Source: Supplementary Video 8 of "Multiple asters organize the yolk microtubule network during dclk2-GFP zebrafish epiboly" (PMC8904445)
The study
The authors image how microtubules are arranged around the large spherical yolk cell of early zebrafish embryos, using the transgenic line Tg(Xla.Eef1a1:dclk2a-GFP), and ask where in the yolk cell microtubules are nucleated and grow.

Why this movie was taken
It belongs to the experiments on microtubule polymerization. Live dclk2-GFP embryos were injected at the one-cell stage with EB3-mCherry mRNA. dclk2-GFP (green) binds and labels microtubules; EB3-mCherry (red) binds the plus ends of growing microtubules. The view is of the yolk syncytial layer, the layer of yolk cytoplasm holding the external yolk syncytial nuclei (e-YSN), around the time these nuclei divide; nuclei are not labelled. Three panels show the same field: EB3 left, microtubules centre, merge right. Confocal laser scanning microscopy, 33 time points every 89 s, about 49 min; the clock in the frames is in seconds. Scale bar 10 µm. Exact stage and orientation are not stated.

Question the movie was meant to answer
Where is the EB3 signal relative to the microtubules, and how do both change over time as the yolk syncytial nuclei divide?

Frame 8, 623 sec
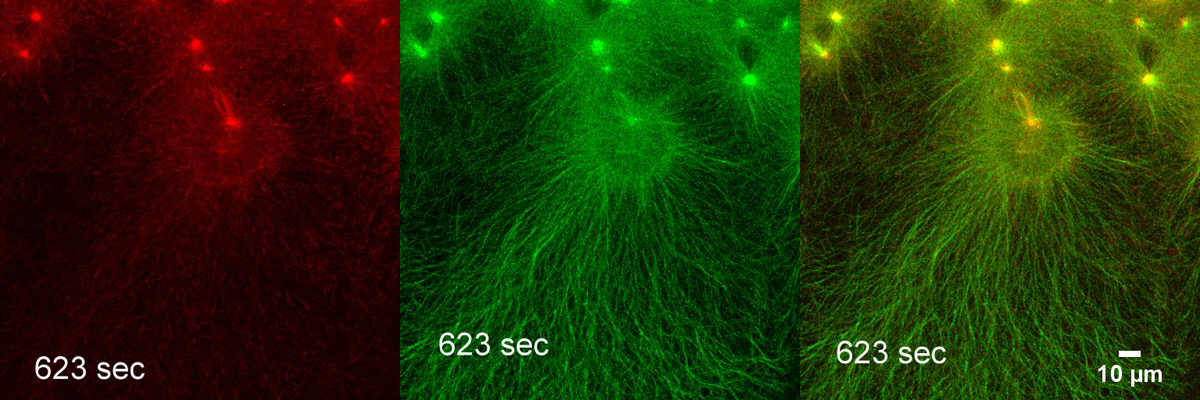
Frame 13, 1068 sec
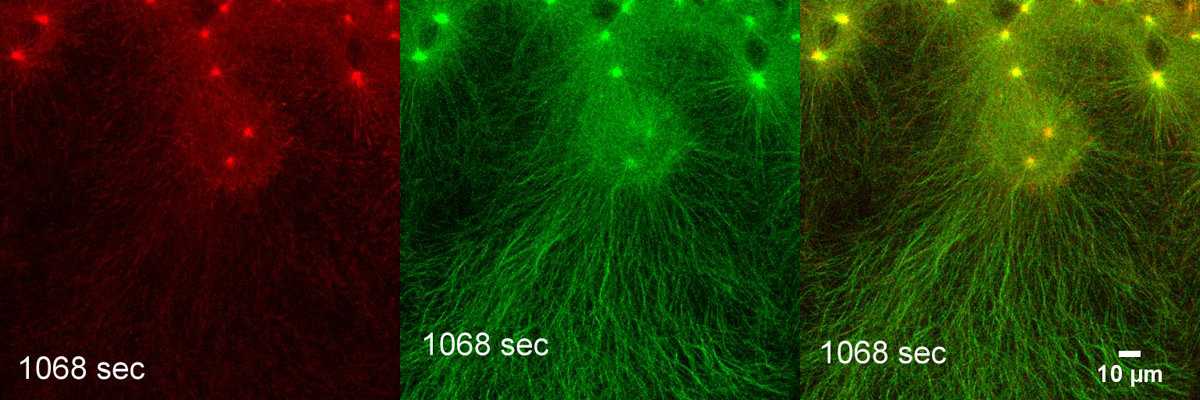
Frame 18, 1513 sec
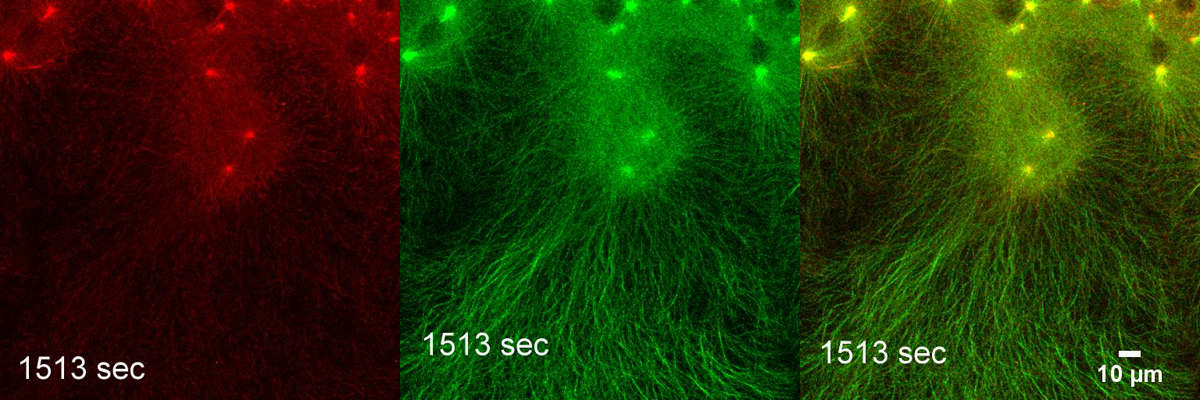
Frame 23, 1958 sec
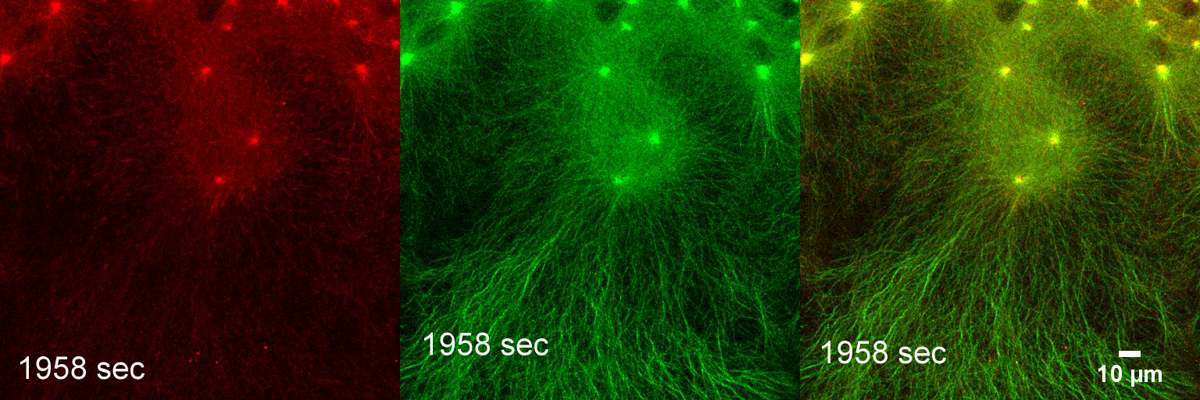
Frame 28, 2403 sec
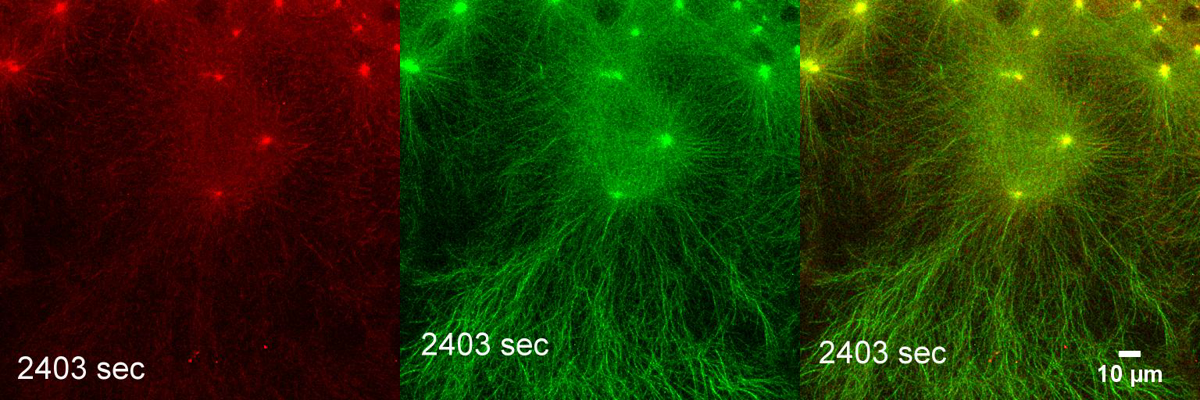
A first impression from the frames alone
Organizing centres split, separate and rebuild asters without a visible nucleus. Neighbouring centres in the same field show clear dark nuclear gaps for most or all of the movie. The lower pair separates to about 38 µm and regrows interphase-like arrays with no gap between its foci, and the nearer upper focus also lacks an adjoining gap of its own. The nuclei may lie out of plane. Alternatively, some centres may be free centrosomes cycling without a nucleus. Centrosome cycling uncoupled from nuclei is known in other embryos under experimental conditions. Free centrosomes could add microtubule-organizing capacity at the yolk-facing edge.

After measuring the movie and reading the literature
Splitting asters likely belong to an unseen nucleus
In one film of a zebrafish yolk layer, two microtubule centres each split and their halves move apart with no clear nucleus beside them, but nuclei were not labelled, and the authors' own figure plus signs of a recent division between the centres make an ordinary nuclear division with an out-of-focus nucleus much likelier than centrosomes cycling alone.

The deciding test, a nuclear label or a depth series, cannot be run on this movie. What follows concerns one embryo and two tracked centres.

External yolk syncytial nuclei divide in a shared cytoplasm, and their centrosomes send long microtubules over the yolk. The first reader saw centres split and rebuild asters without a visible nucleus and suggested free centrosomes.

The splitting is real: 2 of 2 tracked centres split. The lower pair reaches 6.7 µm in frame 5, pauses at 15-18 µm around frames 8-16, and reaches 38.4 µm in frame 34; the upper pair settles at 22-25 µm. Both start at frames 3-5, earlier than stated. No repeated frames or bleaching were found.

The lack of a clear gap is also real. Three known nuclei in the field are 20-45% darker than their surround, while the midpoints of the two pairs never fall more than 5% below it. But one of those known nuclei fades to 20% during the movie, so a nucleus can grow faint without vanishing.

The absence of a nucleus is not shown. Between the nearer upper focus and the lower pair, a dark oval about 10 µm wide appears around frames 19-21 and is 11% below its surround at frame 26, deeper than control midpoints between the asters. Several measurements count against calling it a nucleus: it is almost absent in EB3, it fades in place and shifts after frame 29, it is off both pair midpoints, and an equally dark spot occurred once elsewhere. It is a hint. On the same line, an EB3-rich V stood in frames 3-11 at up to 1.8 times background, as spindle remnants would.

The source paper assigns these foci to a nucleus. Fig. 5A, the start of this field, writes YSN between them and names both as e-YSN centrosomes; Fig. 1A calls the lower one an apparent spindle; the text places EB3 on centrosomes and spindle through mitosis. In Fig. 5D, fixed and DAPI-stained, both asters lie beside a nucleus.

I therefore infer ordinary centrosome splitting at the end of a nuclear division, with nuclei out of focus (about 85%). That the two foci are sister poles, and that the oval is a nucleus, are untested. Free centrosomes, known in enucleated worms and gnu flies, get about 8%, and loss of one nucleus about 5%, together 13%. Three other movies cannot test it. Only the separation measurements add to the paper.

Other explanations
1) Free centrosomes cycling without any nucleus, about 8%. For: 38 µm separation with no clear gap at the pair midpoints; such cycling occurs in enucleated worm and mutant fly systems. Against: EB3 bundle between the original foci, near-synchronous splitting, YSN label and DAPI in the paper. Not excluded, since there is no depth. 
2) One pair lost its nucleus after a failed or unequal division, about 5%. For: one faint oval for four foci. Against: a second nucleus out of plane explains it as well. 
3) The oval is only a clearing between three bright asters, about 40% as an explanation of the oval. For: weak EB3 contrast, drift, fading. Against: the centroid of the three foci is not dark (+0.01 to +0.08) and the midpoint of the nearer upper and right lower foci reaches only -0.045, while the oval reaches -0.10. If true, the nucleus is merely unseen. 
4) The pale ring around the lower pair in frames 8-12 is itself a large nucleus, under 5%; the hollow centre of a late-division aster is likelier (inference).

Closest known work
Nearest: PMC8904445 (source, opened), which already names these same foci as e-YSN centrosomes in division. Left as new: only the separation measurements. 
PMC10627822 (opened): centrosomes duplicate over several rounds and space apart in enucleated C. elegans embryos; the same kind of event as the free-centrosome reading, but there enucleation is genetic and demonstrated; it also cites the fly gnu work of Freeman et al. 1986. 
PMC10911390 (opened): gnu Drosophila explants with asters independent of nuclei; mutant, explant. 
PMC12912265 (opened): yolk syncytial nuclei become postmitotic before epiboly and the array may become non-centrosomal; no free centrosome cycling in the passages read. 
PMC12132318 (opened): yolk microtubules emanate from organising centres in the external YSL; nothing on centrosomes without nuclei in the passages read. 
Ten searches found no report of free centrosome cycling in the zebrafish YSL; titles and abstracts of open papers only.

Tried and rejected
The field-wide census of gaps near foci was not specific, because dark meshes in the yolk cytoplasm passed the threshold; its counts are not used. A difference-of-scales dark-spot filter returned background meshes and not the oval, and was replaced by masked disc-annulus contrast. A candidate of -0.10 to -0.12 in frames 4-7 lay at the search-box corner next to a dim area and was discarded as an edge effect. The idea that the nucleus sits exactly at the midpoint of either pair was tested and came out negative (contrast within -0.05 to +0.02). A first script failed on import.

